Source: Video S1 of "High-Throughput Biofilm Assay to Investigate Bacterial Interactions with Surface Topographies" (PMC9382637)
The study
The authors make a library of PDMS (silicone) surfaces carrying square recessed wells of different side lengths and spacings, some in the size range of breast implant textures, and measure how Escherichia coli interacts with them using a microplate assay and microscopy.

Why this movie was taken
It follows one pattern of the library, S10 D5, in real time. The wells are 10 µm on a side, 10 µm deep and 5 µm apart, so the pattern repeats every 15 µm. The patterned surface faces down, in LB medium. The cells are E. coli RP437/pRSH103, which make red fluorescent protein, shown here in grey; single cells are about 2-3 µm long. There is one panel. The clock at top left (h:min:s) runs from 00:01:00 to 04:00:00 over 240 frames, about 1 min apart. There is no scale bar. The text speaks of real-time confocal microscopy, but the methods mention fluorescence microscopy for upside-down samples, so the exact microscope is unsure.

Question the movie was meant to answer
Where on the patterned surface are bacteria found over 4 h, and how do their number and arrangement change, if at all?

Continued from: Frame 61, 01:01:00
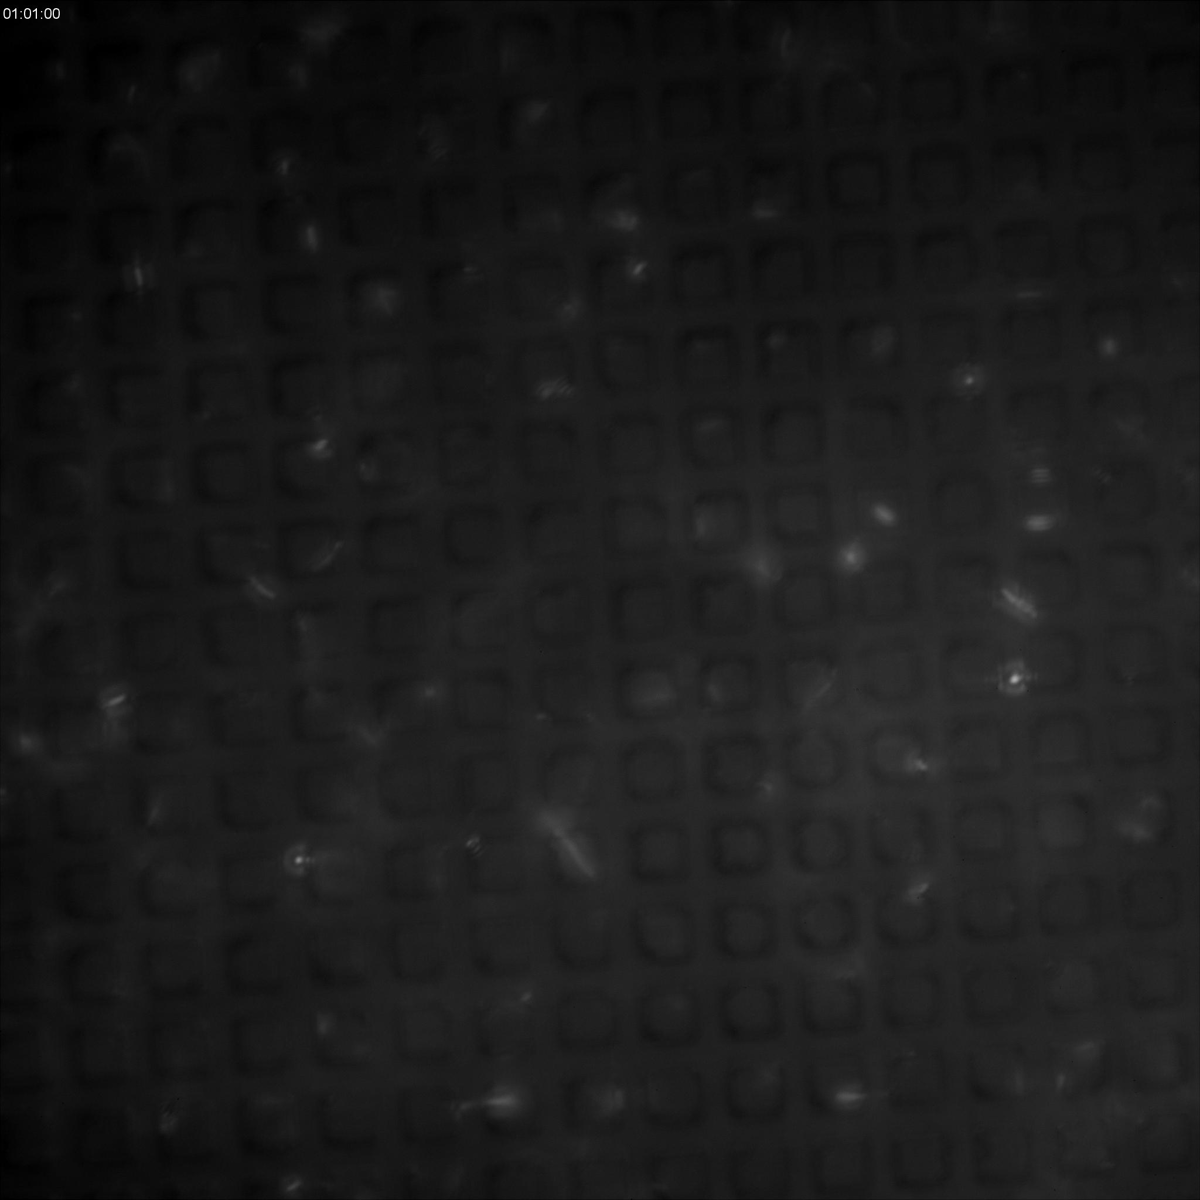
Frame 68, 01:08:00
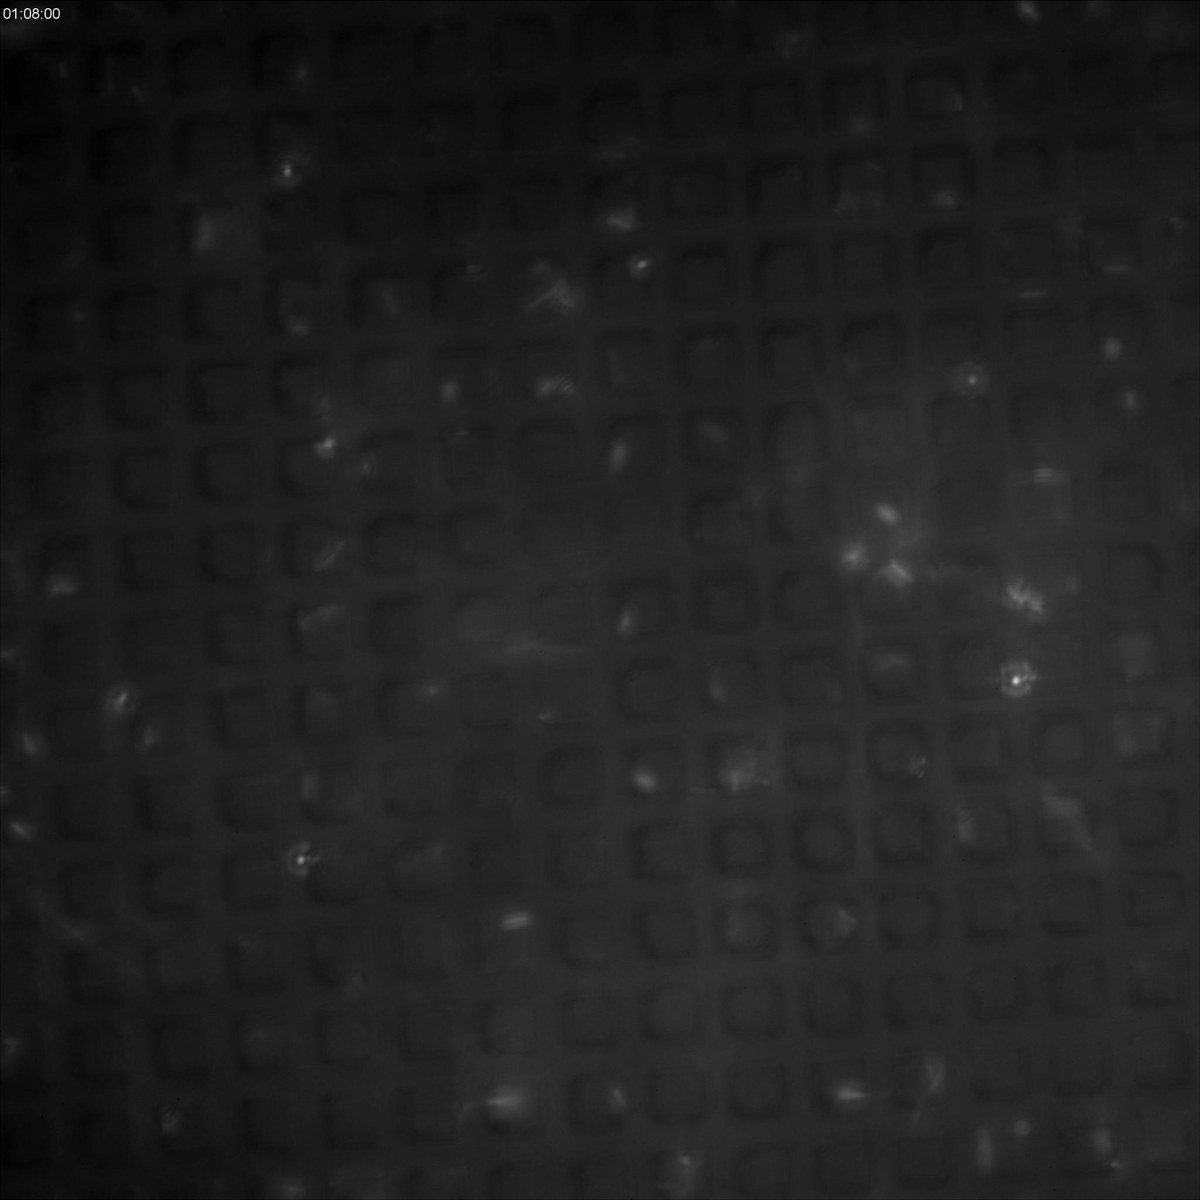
The population continues to exchange cells around a durable core, and new cells are now being held inside the wells. Of the newcomers settling after 61 min and still present at 68 min, about eight, all lie within well outlines, whereas the earliest residents sit on ridges. One takes a spot inside a well from 63 min. Their depth is unknown.

A new cell also joins a pair of attached residents. This third cell appears at 62 min within a few cell lengths of the pair and is still there at 68 min, apart from a brief change of angle at 66 min. It is probably a recruit pivoting on a partial attachment, since no resident visibly divides to produce it.

Losses offset these gains. A bright resident disappears from its site by 63 min, and rounded cells then shift about nearby until 67 min, possibly cells held end-on and slightly out of focus. Another well-edge resident is gone by 68 min.

The long body from 61 min turns at 62 min and is absent at 63 min, so it was not firmly attached. About fifteen residents persist, roughly half on ridges and half over wells, and the loose trio is not evidence of a microcolony.

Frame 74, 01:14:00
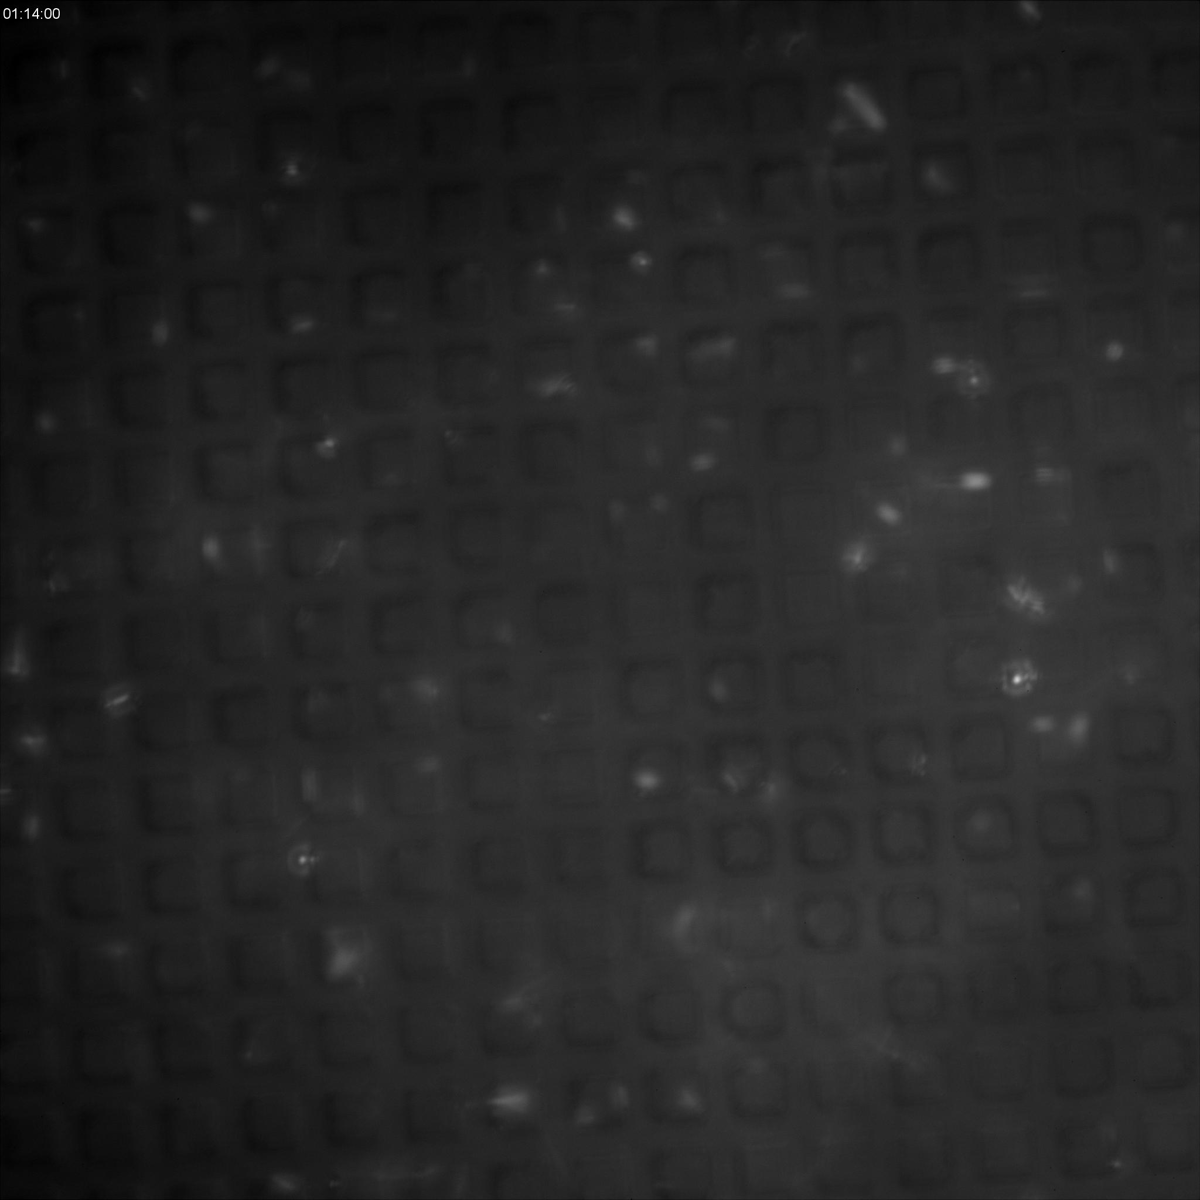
The wells themselves begin to change, which may be what opens them to bacteria. From about 70 min individual wells lose their broad, dark margin and show a thin outline, while neighbours at the same focus keep theirs; such wells rise from roughly one in ten at 68 min to one in four at 74 min. A focus change would alter them all together. Medium is probably replacing trapped air, which in other work dissolves from submerged cavities (PMC5269735), though air is not imaged here.

The durable core remains, but newer contacts fail. The third cell beside the attached pair changes outline at 70 min and is gone by 71 min, about 9 min after arriving, whereas the pair stays, so its adhesion was reversible. Another cell lingers over a neighbouring well until 71 min, then leaves.

Two cells lie near the brightest resident at 73 and 74 min, too briefly to count as settled. A body nearly 10 µm long stays near one place from 72 to 74 min while its angle changes, probably a filament or cell chain held at one point. No division or microcolony is visible.

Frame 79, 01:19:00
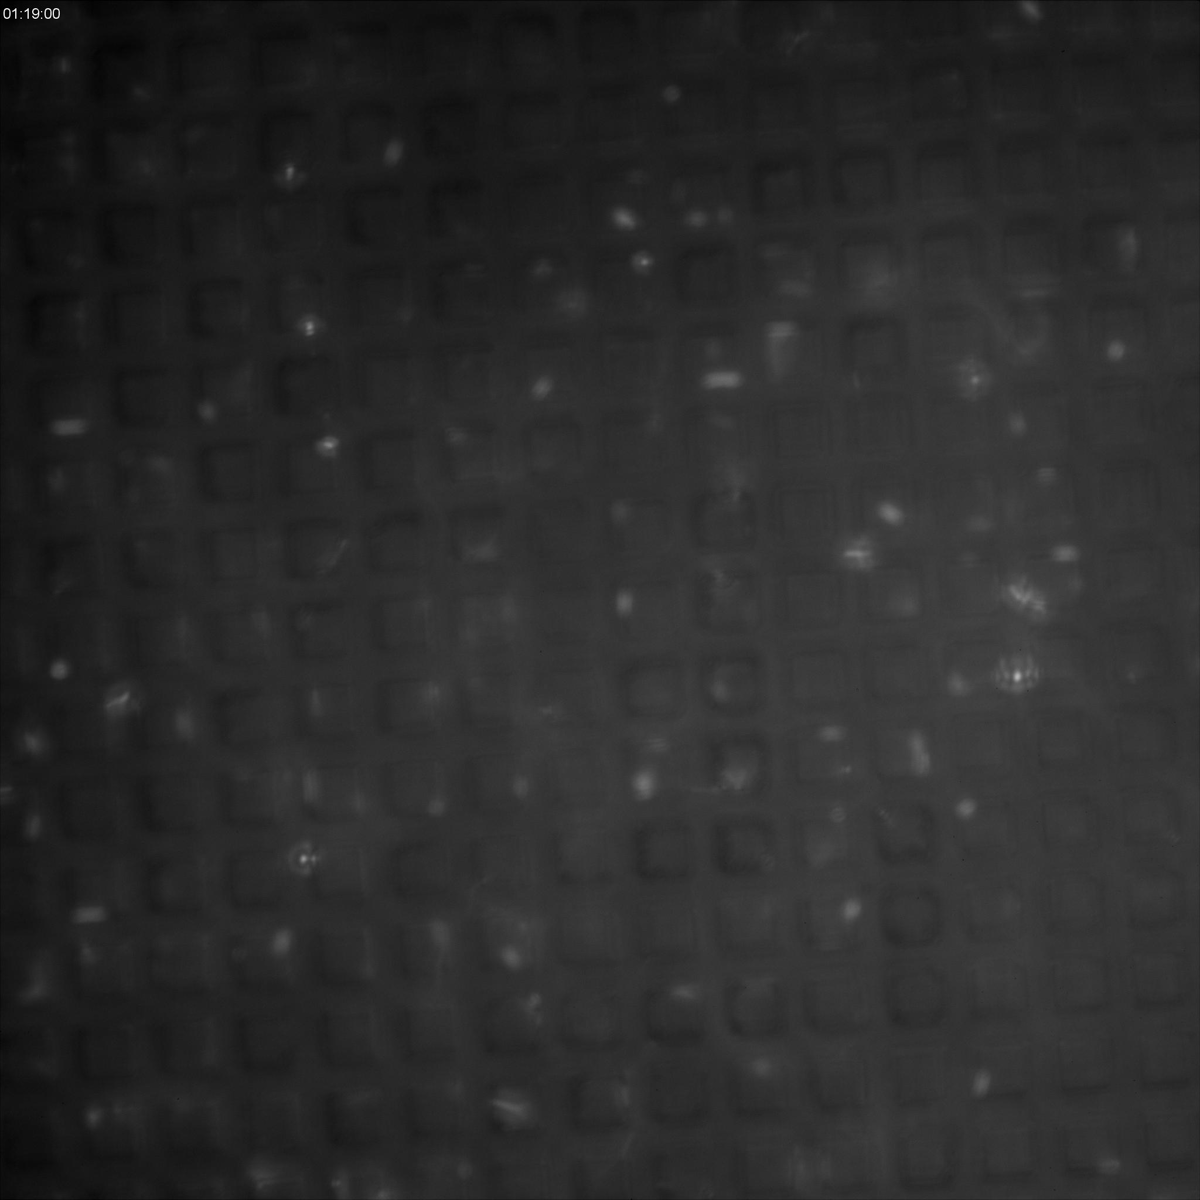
The attached population is gaining recruits, and several now lie flat inside the wells. One rod settles by 75 min and two more by 77 min, and all three keep their place and angle through 79 min, close to and often along a well wall. Contact along the whole cell body gives more adhesion than end-on tethering, so these cells probably no longer pivot. Three cells are too few to show that walls orient them. Several other cells appear at 78 min and remain at 79 min, too briefly to judge.

This follows the wells' own change: those with thin outlines now make up about two in five, up from one in four at 74 min. Over the past quarter hour they have held a sharp cell about three times as often as wells with broad dark margins, as expected if medium must enter before swimmers can. Cells beside a rim can blur this comparison.

Weaker contacts still fail. The two visitors beside the brightest resident are gone by 76 min, and a bright cell near a well wall by 75 min. The long body turns again, then is gone by 77 min, so its hold was reversible. The older ridge core stays, with no visible division or microcolony. The stripes around the brightest resident are probably optical rather than added cells.

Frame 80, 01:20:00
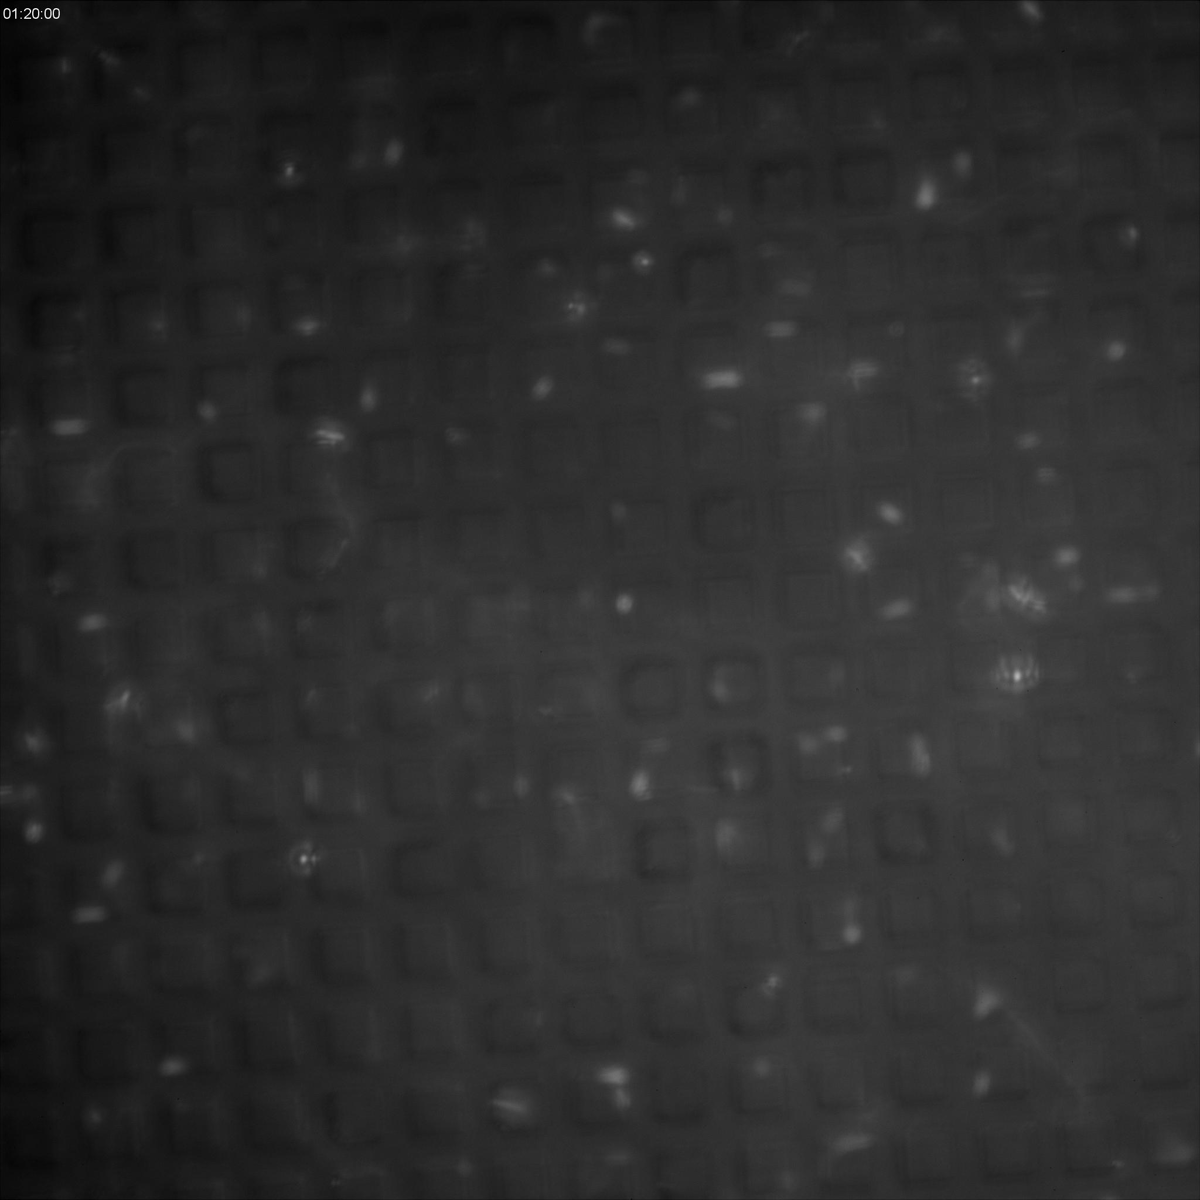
The surface population turns over quickly around its firmly held core: within one minute roughly a dozen cells appear at new sites, while several seen at 79 min leave theirs. The departures include a round cell near a well's edge and several cells over or beside other wells. A new rod one ridge away from the lost round cell could be that same cell relocated, since motile *E. coli* can cross many wells in a minute. Another new cell ends a straight trail about 25 µm long, probably a swimmer caught during exposure, though its direction is unknown.

The flat-lying rods keep their place and angle, supporting firm whole-body contact. Other residents move without leaving: one bright spot lengthens into a rod and another elongated cell becomes round, as expected if cells held at one end tip over or stand up, though a focus change could contribute. The newcomers lie on ridges and over wells, too briefly to count as settled, and no division or microcolony is visible.

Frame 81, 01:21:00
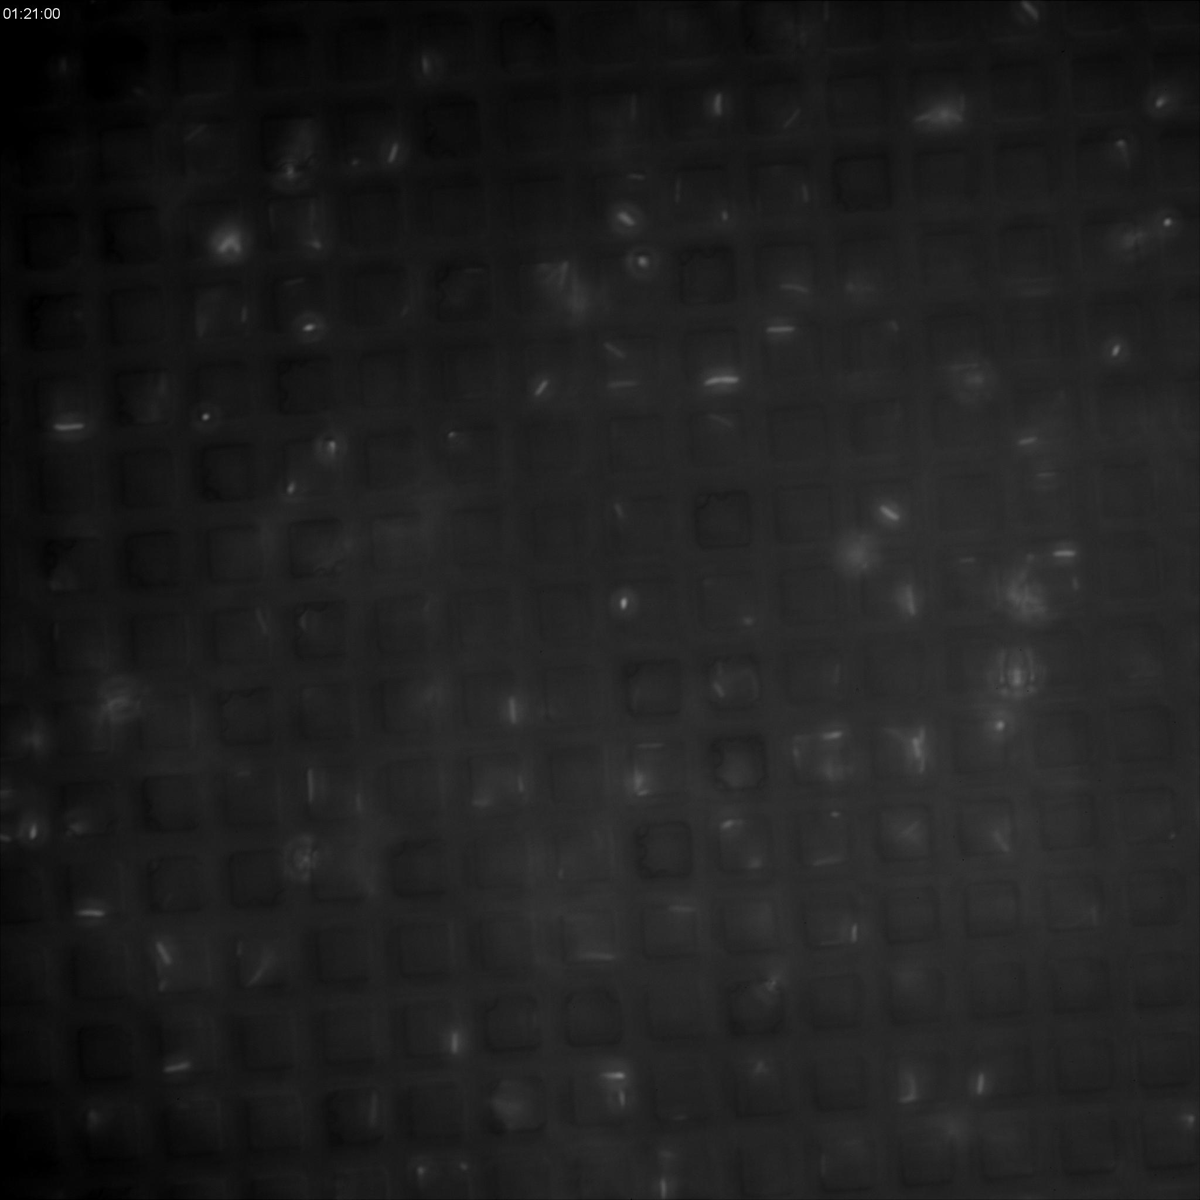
The attached population occupies at least two depths, and the sharper group now lies inside the wells. As focus moves, cells sharpen in place into single rods, and nearly nine in ten of these rods fall within well outlines, against about 44% expected by area. The long-held ridge cells that were sharp at 80 min blur into halos instead. Focus has therefore probably moved from the ridge tops into the wells, so ridge cells are now undercounted and the rise in sharp cells is not all recruitment.

About three quarters of the rods beside a wall lie nearly parallel to it, compared with a third expected by chance, so cells may align where a wall offers extra contact. Confinement by the wall explains part of this, and silicone edges can scatter light into wall-parallel lines.

A few wells still show broad dark margins beside many with thin outlines, so the change in the wells is not just focus. Exchange continues: a bright cell near a wall is gone, as is the swimmer with its trail, while several bright cells appear at new sites. Part of the rapid turnover I described at 80 min may have been focus. No microcolony is visible.

